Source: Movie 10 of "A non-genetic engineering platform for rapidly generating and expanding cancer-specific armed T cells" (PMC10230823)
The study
The authors culture human blood mononuclear cells with IL-2 and a bispecific antibody. One arm binds CD3 on T cells; the other binds PSMA, a prostate cancer surface antigen. The antibody stays on the T cell surface ("armed" T cells). They compare four antibody formats with T cells grown with the standard anti-CD3 antibody OKT3.

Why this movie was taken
It belongs to a live-imaging set pairing each T cell type with one of two human prostate cancer lines, LNCaP (PSMA-positive; Movies 1-5) or PC-3 (Movies 6-10; commonly used as a PSMA-negative line, though the text supplied does not say so). Here T cells armed with the hole-knob format (whole-antibody-like, with Fc) are co-cultured with PC-3. Cancer cells were plated 24 h before T cells were added at 2 T cells per cancer cell. Single greyscale transmitted-light panel, no fluorescent marker, no labels. Methods state one image every 5 min for 10 h; the file has about 181 distinct frames, so its exact duration is unsure. No clock or scale bar.

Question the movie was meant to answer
How do the armed T cells move and behave around PC-3 cells, and what happens to the PC-3 cells over time?

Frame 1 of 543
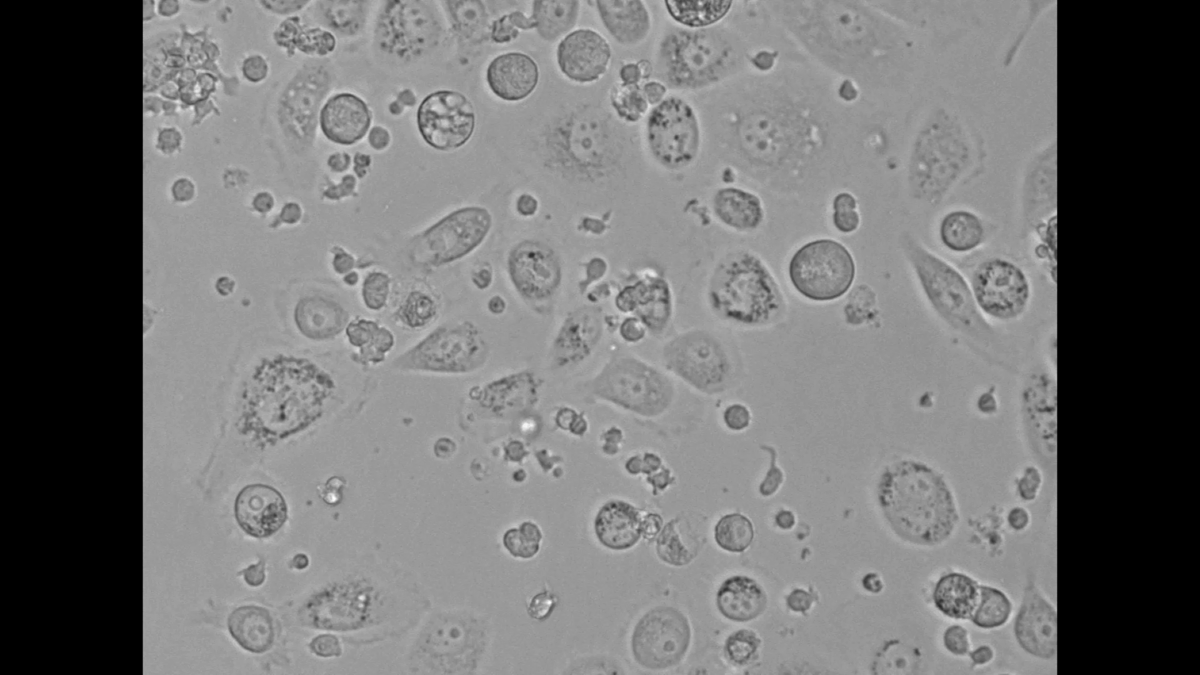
The system pairs large adherent PC-3 prostate cancer cells with small human T cells carrying a hole-knob bispecific antibody on their CD3. On a PSMA-bearing target, the antibody's free arm should bridge the two cells, cluster CD3 and trigger an immune synapse, through which T cells deliver perforin and granzymes. PC-3 is commonly used as a PSMA-negative line, so this pairing probably asks what armed T cells do without that bridge: keep crawling and touching, or still stop and kill. Activated T cells can also kill by other routes, including alloreactive or NK-receptor recognition.

At the start, many PC-3 cells are well spread, with thin lamellae and visible nuclei and nucleoli, so they are attached and apparently intact. Others are round; these could be mitotic, poorly attached or injured, and one frame cannot separate these. Some hold dark perinuclear granules or large vacuoles, suggesting stress or variable health before much T cell action.

Several T cells are polarised, one with a long trailing tail like a uropod, which suggests they are migrating; others are round. Some form small clumps, and a few groups, including a large cluster at the field's edge, press against or overlie cancer cells. Contact alone does not show a synapse or killing.

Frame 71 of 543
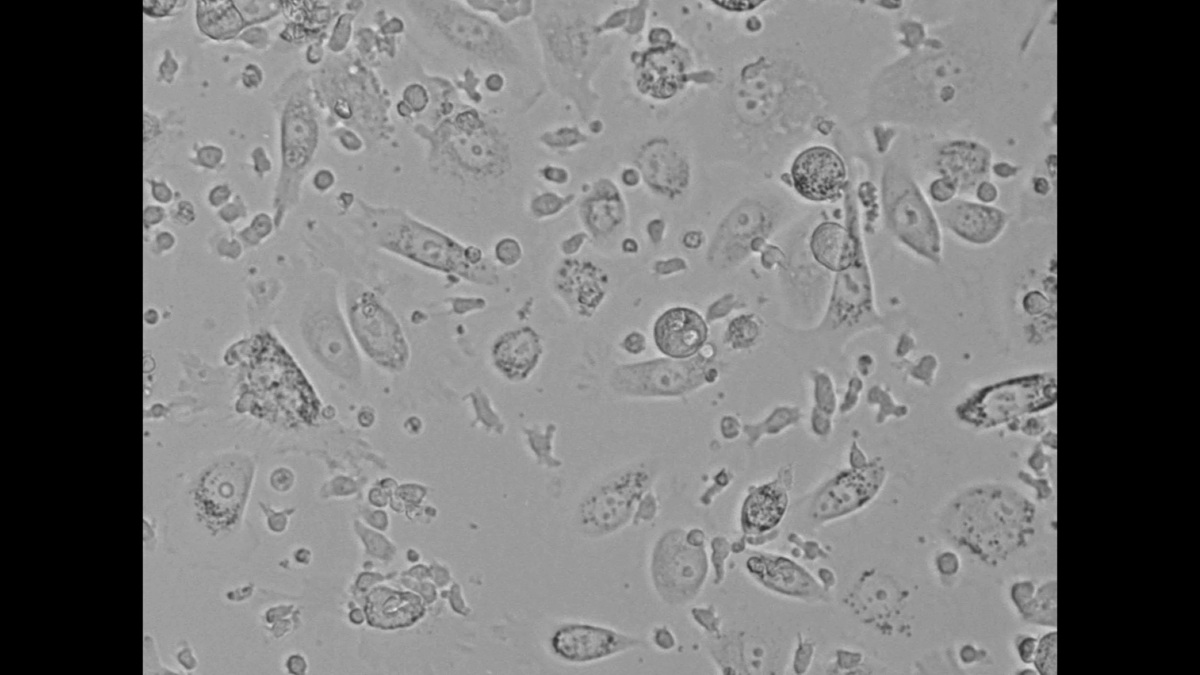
The PC-3 cells are still attaching, moving and dividing among increasingly motile T cells. A large, smooth round cell stays round early in the interval, then gives way to two smaller round cells side by side. This looks like cytokinesis and suggests that this cell, at least, was round because it was in mitosis rather than injured. One daughter probably then flattened beside its still-round sister. Many other PC-3 cells are now elongated and spread.

More T cells have become elongated or irregular with protrusions, and loose clumps form and disperse, consistent with actin-driven crawling and mostly brief contacts. However, T cells now crowd around one cancer cell near the lower left, and one large granular PC-3 cell has drawn in, leaving fine fibres on the substrate. Retraction could reflect stress, movement or early T cell damage. There is no widespread lysis so far, as expected if PC-3 gives the antibody's free arm little PSMA to bind, though killing may simply be slow.

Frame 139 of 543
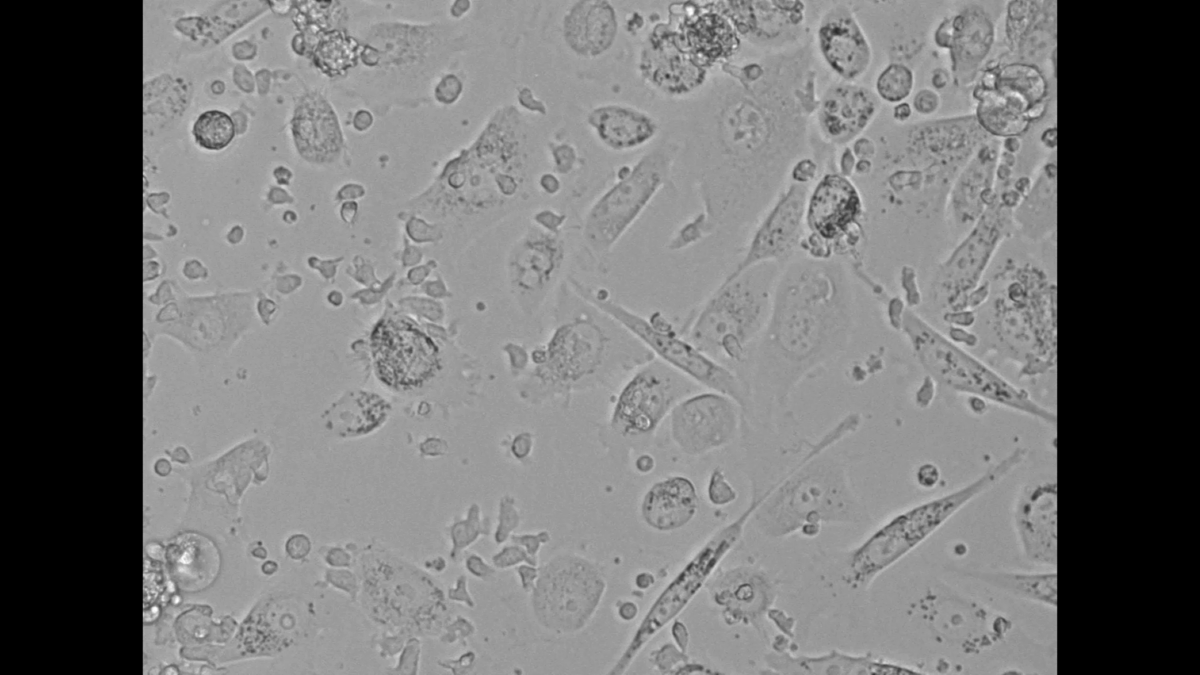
The PC-3 population stays alive, motile and proliferative, while the first dead cells come into view. One round granular cell pinches at its middle and separates into two round daughters, which share its dark granules and then flatten, so granularity alone does not mark a dying cell. Several others stretch into long spindles, as migrating cells do. The large retracted granular cell re-spreads and shifts before drawing in again, now with T cells gathered beside it; its earlier retraction was therefore reversible, not the start of death. The lower-left T cell crowd also loosens, leaving what appears to be the same cancer cell spread and intact.

T cells keep changing shape and regrouping, consistent with exploratory contacts that mostly do not commit to killing. At the upper-right edge a large round cell puts out swollen blebs and ends as two round bodies pressed together, which fits blebbing late in cytokinesis better than lysis. Death looks different: a clear balloon around compact granular contents appears near the left edge already formed, and a second balloon arrives with a clump of small cells at the lower left. These are probably loose corpses, so no T cell attack can be assigned to them. A ragged, vesicle-covered mass pressed against a granular cell at the upper edge may also be dying.

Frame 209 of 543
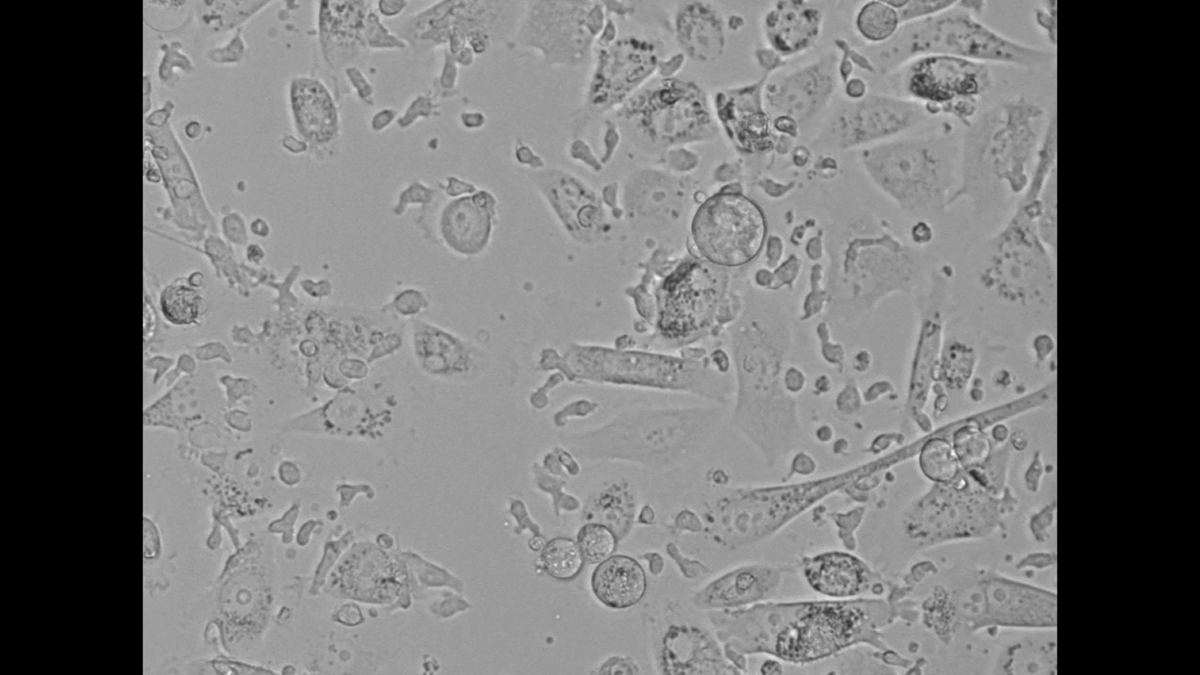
The PC-3 cells are still cycling and migrating under repeated T cell contact. A broad, flat cell in the central-right region pulls in abruptly and becomes a large, smooth sphere that stays round, most likely mitotic rounding, in which cells loosen their adhesions and stiffen the actin cortex. T cells touch it, but its division is not yet visible, so injury is not excluded. Three other round cells, one at the lower centre and two at the right, each split into two daughters, seven or eight images after rounding up.

The large granular cell, drawn in earlier, travels several T cell lengths toward the field's centre with T cells still clustered around it. Its movement argues against rapid killing despite prolonged contact. Most other T cells are elongated or branched and keep repositioning, as expected for crawling without stable synapses.

The blebbing pair near the upper right smooths, separates and flattens into two spread cells, so it was a division. Some loose bodies do look dead: a clear balloon with granular contents shows briefly beside the large granular cell, and a rough granular ball leaves the upper cells and is carried across the field, with no visible T cell attack on either.

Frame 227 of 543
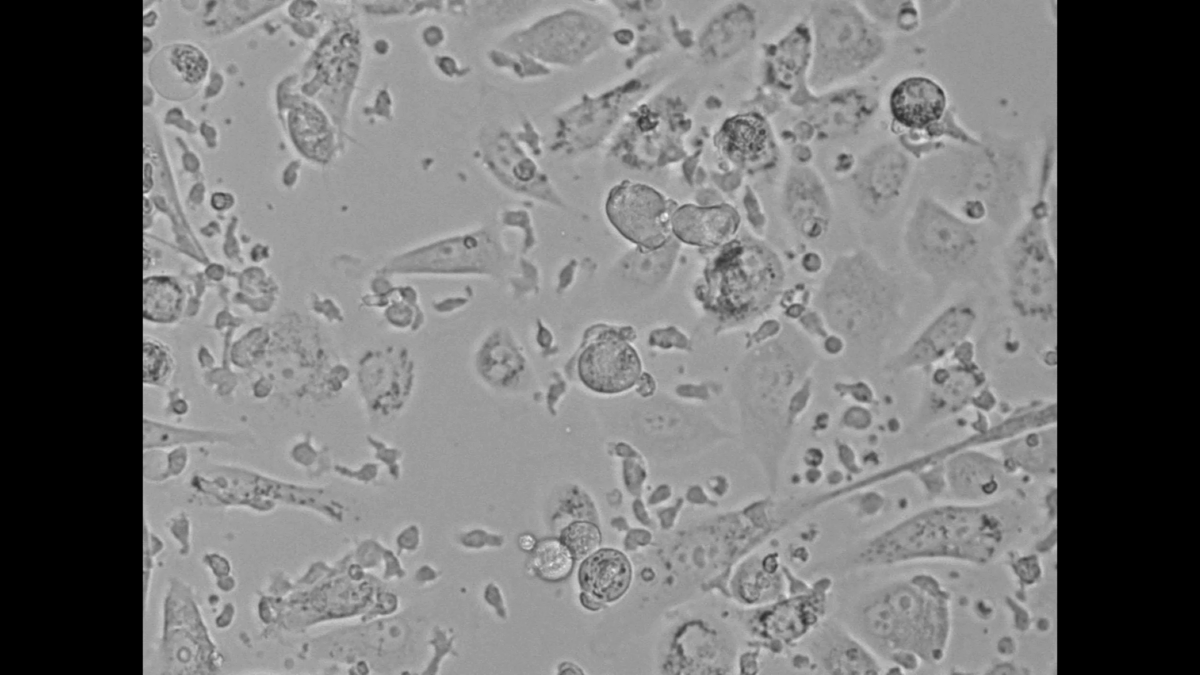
The large sphere completes division, confirming that its rounding was mitotic rather than injury. It stays round for most of the interval, then rapidly becomes two bodies, whose surfaces bleb violently before settling into two smooth, lobed daughters. Such blebs probably form where actomyosin pressure detaches membrane from cortex late in cytokinesis.

Other PC-3 cells keep their adhesions and cell cycle working: the new pair beside the long cell process first loses its dark rim and then flattens, a round cell left of centre spreads into a spindle, and the much-contacted granular cell broadens as most T cells leave it. A blocky central cell abruptly rounds with T cells attached; mitosis and T cell injury both remain possible.

A dead cell also comes into view. Near the upper left, a clear balloon around compact granular contents appears between two images already swollen, so it was probably carried in and its place of death is unknown. One unflattened daughter in the lower-central cluster turns pale and bright, perhaps because it lifts off the substrate. Neither shows a preceding T cell attack, while most T cells keep crawling and changing partners.

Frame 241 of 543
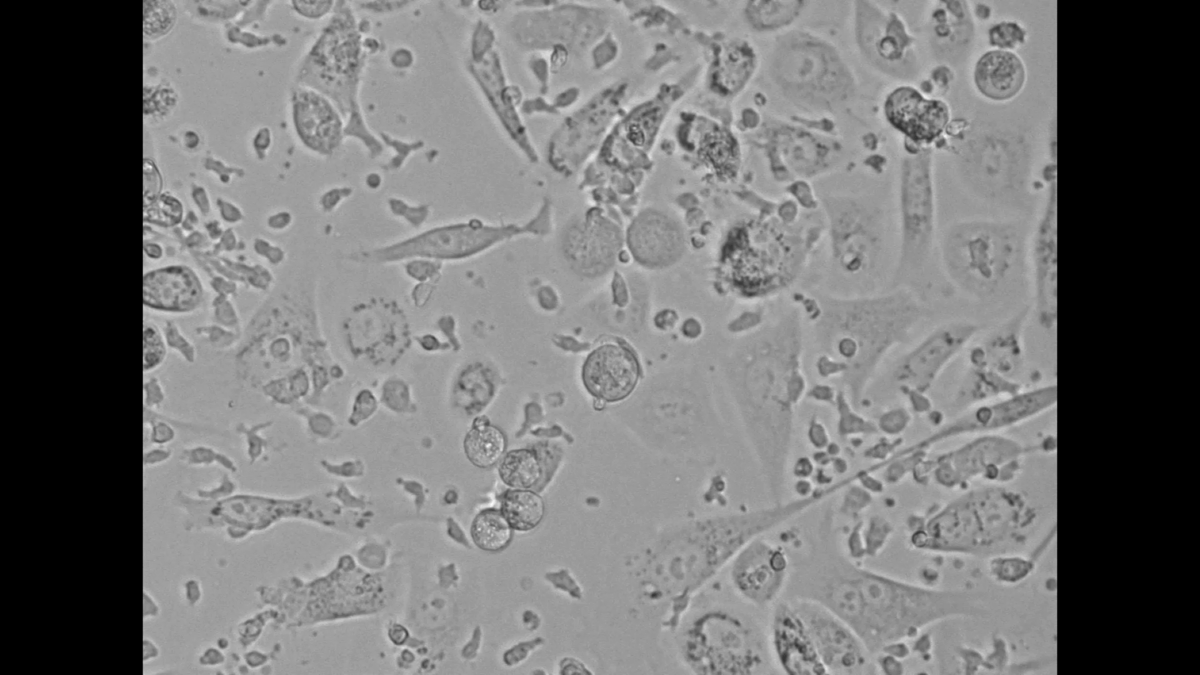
The two rounded central daughters now probably begin to settle onto the substrate. They tighten from lobed shapes into smooth spheres and hold that form for most of the interval, then both lose their dark rim in the same image while keeping their outlines. Nearby round cells stay sharp, so this is not a focus change, and the pair beside the long process paled in the same way just before it flattened. Membrane rupture cannot be excluded, but it would have to strike both sisters at once. T cells lie close to them, but no stable synapse precedes the change.

Elsewhere the cell cycle continues. In the lower-central cluster, the dark granular cell divides early into two round daughters. Its pale neighbour regains granular contrast, so its paleness was not damage. The dark round cell near the upper right finally pinches into two lobes, probably beginning cytokinesis. The T cell-touched central cell stays round and undivided.

The upper-left balloon fades around its granular remnant, as an already dead cell would. Most T cells keep crawling among spread PC-3 cells, so damage remains isolated.

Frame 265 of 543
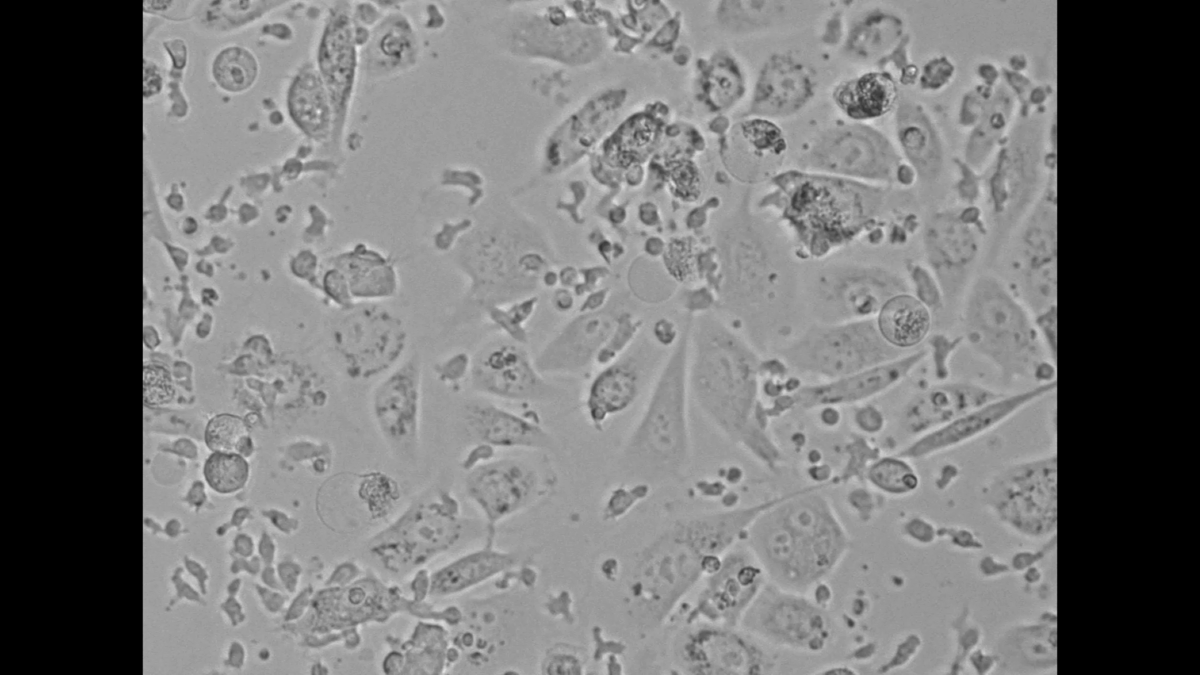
PC-3 cells are mostly completing division and re-attaching, while dead cells drift through. The paired central daughters flatten progressively into spread cells, joined for a while by a thin thread that is probably their last cytokinetic bridge. The T cell-touched round cell divides midway, so its rounding was mitotic. Its daughters shift leftward while still round, probably weakly attached. The lower-central round cells also flatten into spindles.

Death is clearer elsewhere. By the end, several clear balloons hold compact granular remnants, consistent with membrane failure and swelling after nuclear and cytoplasmic collapse. They seem loosely attached and may have drifted, so their origins are uncertain. The dark upper-right pair separates, then blebs and becomes irregular, which daughters here have done before settling. Nearby, a granular cell that already carried a rough mass stays lumpy among crowded T cells; T cell damage is possible, but it does not visibly lyse.

The large granular cell rounds up smoothly and re-spreads, surviving further T cell contact. The spindle left of centre retracts, leaving fine fibres, with T cells beside it.

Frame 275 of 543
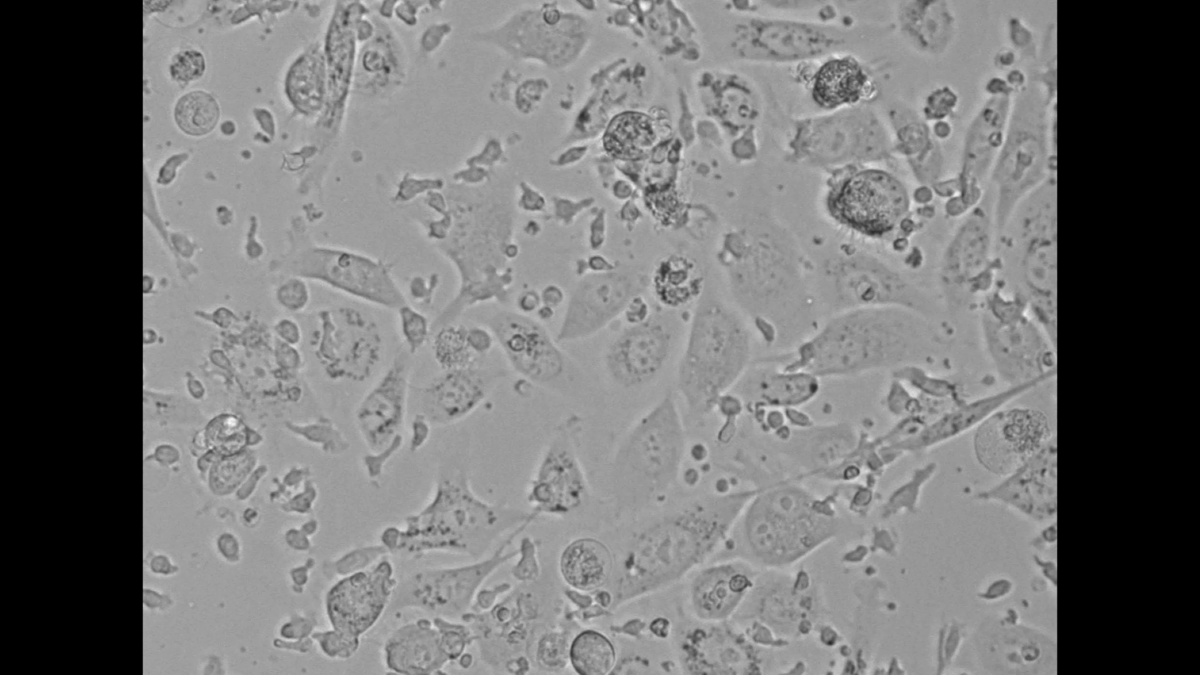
The PC-3 cells keep remodelling their adhesions while damage stays confined to a few cells. The spindle left of centre re-extends, so its retraction was reversible. The large granular cell instead pulls in its ragged margins and becomes compact, leaving fine retraction fibres anchored around it; contractile rounding explains this better than lysis, and it has recovered from rounding before. At the lower left, a cell crowded by T cells also draws into a thick body, where mitosis and T cell injury both remain possible.

In the upper-central cluster, an irregular granular cell rounds up quickly and then puts out clear blebs beside clumped neighbours. The dark upper-right body, a recent product of division, keeps blebbing; daughters here bleb after cleavage, so this alone does not mark death. The ballooned remnants change place between frames while spread neighbours stay put, so these are probably detached corpses carried by the medium, and their positions cannot reveal which T cells, if any, killed them. Most T cells still crawl and regroup.

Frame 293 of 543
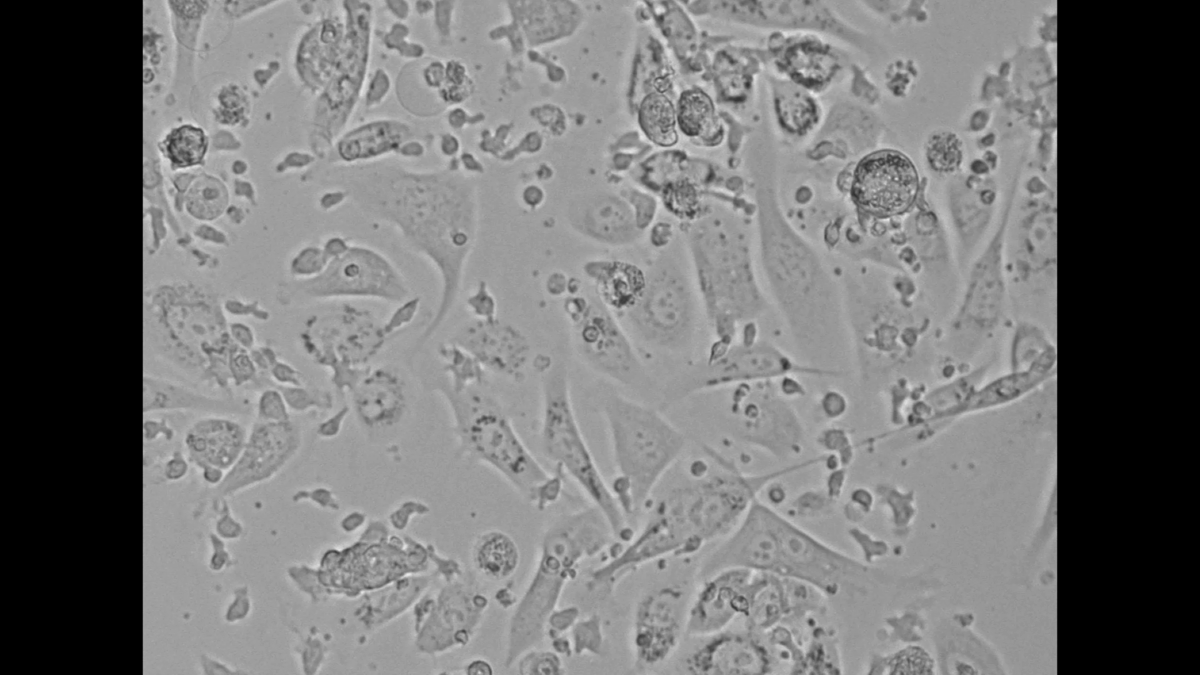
The PC-3 cells complete another division and keep migrating under T cell contact. The irregular cell in the upper-central cluster stays round, stretches with blebs at both ends, then splits quickly into two daughters that still bleb. This looks like cytokinesis, so its earlier rounding and blebs were mitotic, not damage. The dark upper-right body stops blebbing and seems to flatten among neighbouring granular cells, so its blebbing was reversible, although crowding makes its identity uncertain.

The large granular cell tightens into a smooth, sharp-edged sphere with T cells on its surface. It stays intact but undivided, so mitotic arrest or another reversible rounding remains possible. At the lower left, the T cell-crowded cell does not divide; it re-spreads unevenly, then becomes a long, lumpy body with T cells still attached. This prolonged engagement makes it a good candidate for injury, but it has not visibly lysed. Elsewhere, spread cells elongate into spindles, while ballooned corpses drift past.

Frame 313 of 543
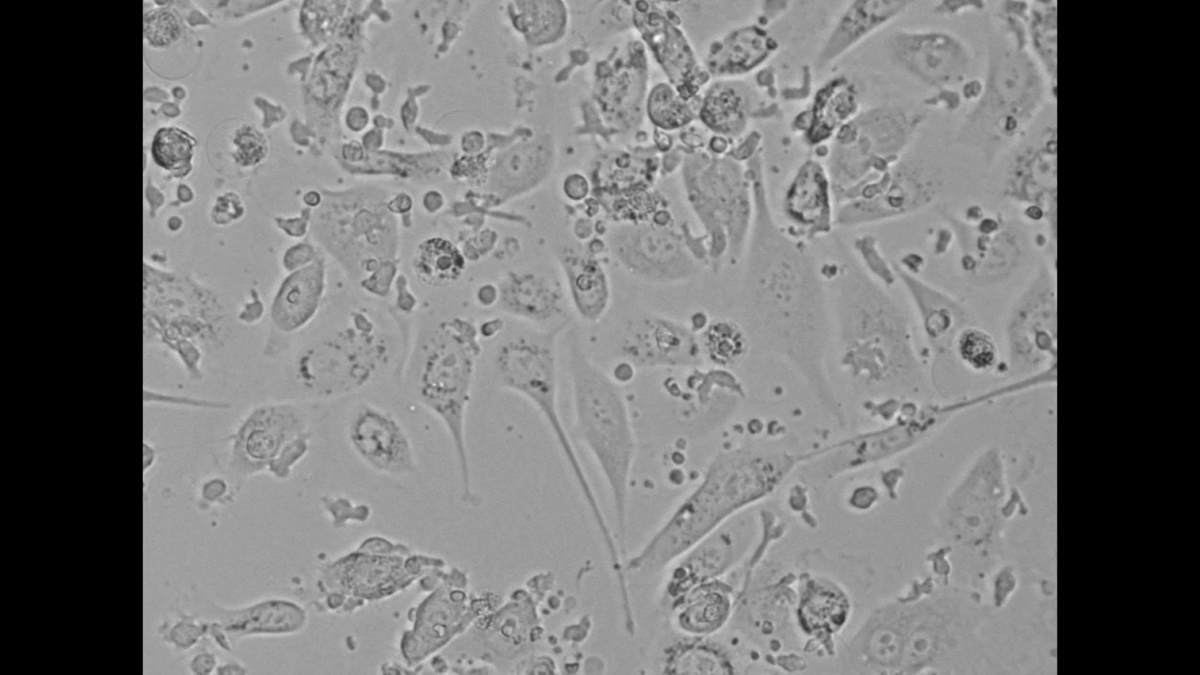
The large granular PC-3 cell finally loses its anchorage. It stays a sharp-edged sphere with small bodies, probably T cells, on its surface, then sweeps past spread neighbours toward the lower left and is gone from the field by the end. That path is too fast and too far for crawling, so it has probably detached and been carried by medium flow. It never divides or visibly lyses in view, so mitotic detachment, injury-related loss of adhesion and anoikis all remain possible, and its fate is unknown.

The upper-central daughters keep separate, intact outlines; their blebbing waxes and wanes, and the right one begins to lose its sharp edge, probably starting to spread. Left of centre, a spindle cell's body advances away from a still-attached rear, drawing out a very long tail, as migrating cells do when rear release lags.

At the lower left, the T cell-crowded cell rounds partly, then becomes lumpy again without lysing, so prolonged contact still has not produced clear killing. Elsewhere T cells keep crawling and regrouping.

